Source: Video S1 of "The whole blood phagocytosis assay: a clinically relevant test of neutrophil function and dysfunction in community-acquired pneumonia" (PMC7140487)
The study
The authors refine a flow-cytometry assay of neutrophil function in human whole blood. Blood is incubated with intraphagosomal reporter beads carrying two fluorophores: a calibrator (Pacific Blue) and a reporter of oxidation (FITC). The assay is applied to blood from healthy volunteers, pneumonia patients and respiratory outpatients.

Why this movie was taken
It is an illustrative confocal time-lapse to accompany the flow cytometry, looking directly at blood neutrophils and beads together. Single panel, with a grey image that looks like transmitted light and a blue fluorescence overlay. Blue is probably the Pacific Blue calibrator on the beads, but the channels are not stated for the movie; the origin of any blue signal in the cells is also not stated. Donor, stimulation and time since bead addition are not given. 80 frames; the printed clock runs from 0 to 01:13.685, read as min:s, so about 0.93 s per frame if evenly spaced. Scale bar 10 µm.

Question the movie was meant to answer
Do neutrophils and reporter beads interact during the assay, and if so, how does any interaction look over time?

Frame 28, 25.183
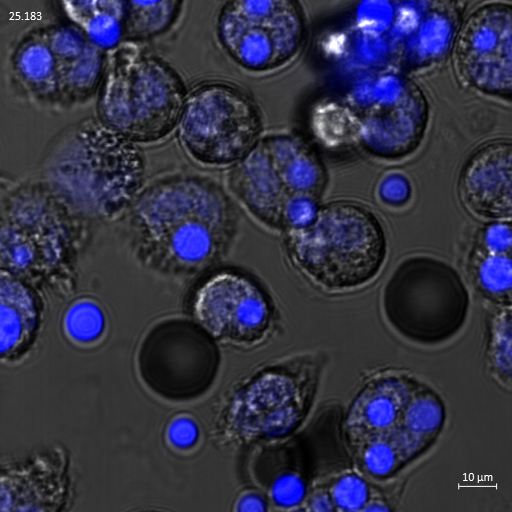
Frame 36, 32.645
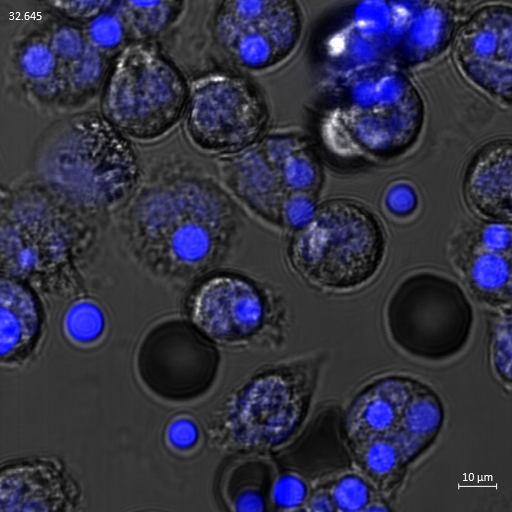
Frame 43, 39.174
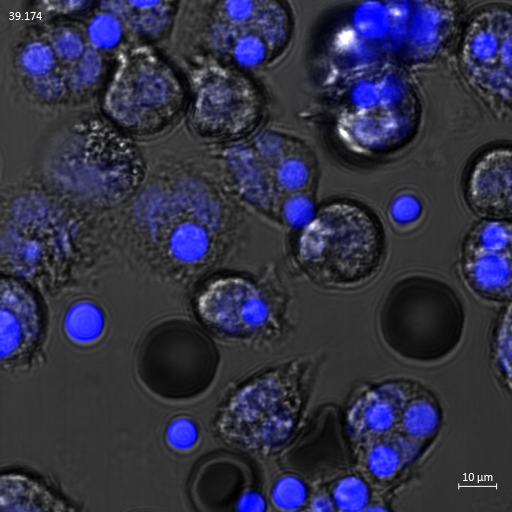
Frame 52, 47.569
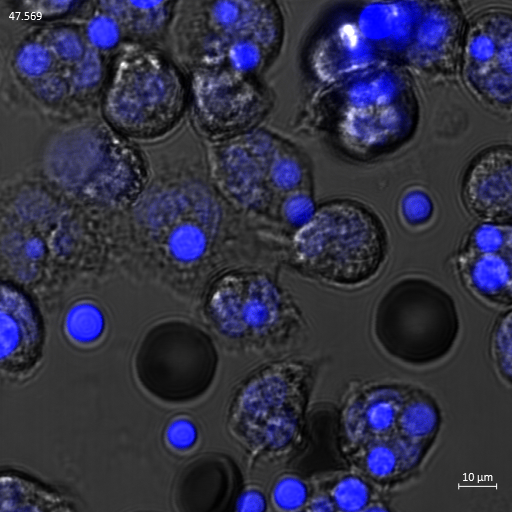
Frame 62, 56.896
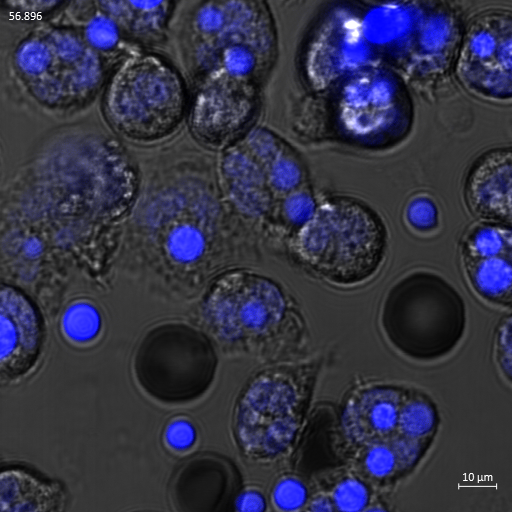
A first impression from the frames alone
Bead-free cells engage beads already held by neighbours, while isolated beads are left alone. Seen: three bead-free cells each press on or extend a process to a bead at the edge of a loaded cell or cluster. Isolated beads nearby are not gripped; the frayed cell only sends a thin stalk close to one. Inference: loaded neutrophils may attract neighbours (established: activated neutrophils release chemoattractants such as LTB4), or several cells may compete for a partly exposed bead. If so, bead uptake per cell in the assay is not independent between cells. Crowding is a strong alternative, because cells that touch loaded cells inevitably touch their beads.

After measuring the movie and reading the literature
Empty neutrophils touch beads wedged against crowded neighbours
In one crowded 74-second movie, three of seven white blood cells without beads touch or reach towards beads lying against neighbouring cells, but none takes a bead, crowding alone could give this pattern, and another cell swallows a bead that no neighbour was holding, so a preference for held beads is not shown.

The tests this claim needs, many fields, low density and a blocker of neutrophil signalling, cannot be run on one movie. The chance test that could be run does not favour a preference once crowding is included.

What is seen: three of seven listed neutrophils without beads touch or reach towards beads lying against other cells. The upper-left cell stays put and sends a process to a bead wedged among several cells. The cell beside the two-bead neutrophil is at its bead from the start. Only the third, below the upper loaded cell, makes a fresh approach, closing from 85 to 45 px between frames 31 and 53 as both cells move. These two had been joined by a strand earlier. None of the three takes a bead by frame 80.

The comparison with isolated beads is weak. Two of the three cells have no free bead within 133 px; the third is 18 px from one but already occupied. Two other empty cells met free beads. One lay 4-10 px away in sampled frames 6-21 and moved off, while pressed on cluster beads; the frayed cell pointed a process at another and withdrew. So free beads were probed, but none of three was gripped.

The one clear enclosure I saw is of a bead no neighbour holds. It drops out of the comparison because that cell now counts as loaded. This bias is built into the categories.

Placed at random, a cell-sized disc that touches a bead touches a held one about a third of the time. Required to touch two cells as well, it does so 54-69% of the time, so three of three is unremarkable. The estimate is rough: hand-drawn circles, one frame, and one setting gave an opposite, unstable value.

Evidence against my reading deserves weight. The approaching cell moved farther in 16 frames than four other empty cells, 26.5 px against 10.2-16.9, towards a loaded cell. Attraction known from swarms could do this, but it is one cell and the cause is untested. Passing of particles between phagocytes is also known; no pass is clearly seen here.

The likeliest account is crowding. The assay itself is shaken and gated on single cells, unlike this settled layer, so nothing here shows that its counts are affected. The paper uses the movie only to show that beads and neutrophils interact and reports no neighbour effect.

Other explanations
1. Chemoattractant release (such as LTB4) by loaded cells. For: established in neutrophil swarms; B shows the largest displacement of five empty cells, 26.5 px against 10.2-16.9, towards a loaded cell. Against: 1 of 3 cells only; A and C do not travel; B and the loaded cell had earlier been joined and both move; no LTB4 or calcium readout, no blocker. Untested. About 0.10 as the main cause.
2. Two cells competing for a partly exposed bead. For: beads A and C lie between cells, and B's ruffles meet its bead. Against: 0 of 3 beads changes owner by frame 80; bead B looks enclosed at frames 28-45, though one section cannot prove it. Untested. About 0.12; compatible with crowding.
3. Optical overlap of cells at different heights, without contact. For: one optical section, with focus differing between cells. Against: B's outline deforms against the loaded cell and C's edge follows its bead. About 0.03.
Drift or spliced frames: excluded.

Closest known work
Nearest: PMC6746390 (opened, passages). Zebrafish neutrophils pass fungal spores to macrophages through a tethered contact; it also shows neutrophil-to-neutrophil transfer by drop-off and re-uptake. Uncoated beads were not shuttled, beta-glucan beads were. Same: a second phagocyte at a particle another phagocyte holds. Differs: completed transfer there, 0 transfers here.
PMC10777075 (opened, passages): human and mouse neutrophils swarm on patterned bacterial particles, dependent on LTB4 and CXCL2, with pseudopods in crowded clusters and phagocytic cups seconds after contact. Same: crowded neutrophils around particles. Differs: recruitment was tested; here one unperturbed field.
PMC9822988 (opened, passages): single human neutrophils engulf IgG or C3b beads after contact. Same: contact, then cup. Differs: one cell and one bead.
PMC7372224, PMC4466529, PMC3551912: openings only, not opened.
Left as new: only a small in vitro example of three human neutrophils touching beads at neighbours' borders, without transfer. I did not find held-versus-free bead preference reported in 8 searches, which is not proof of absence.

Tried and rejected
Texture mask for free-bead gaps: returned its own exclusion radius or bead halos. Template tracking of A-C not used; nuclear centroids used. B's nuclear track after frame 57 jumps into the loaded cell, so the 62 and 86 px values are discarded. Frame-1 edge value of 61 px for the cell below the cluster is a wrong edge. Automatic fringe distance for cell D hit its 22 px search limit, probably the bead halo, so D's distance is read by eye. First random-disc test ignored crowding; repeated with discs required to touch cells. Its three-neighbour, tight-overlap setting gave a held share of 0.01 but looser settings 0.59-0.69, so that condition is unstable. My first draft said almost no empty cell had a free bead within reach; the gap list does not support that (3 of 7 come within about 20 px) and I dropped it. Scale caution: dark discs, probably red cells, measure 77-80 px, about 20 µm by the bar, against about 7.5 µm known, so the bar may be wrong; I argue in pixels.

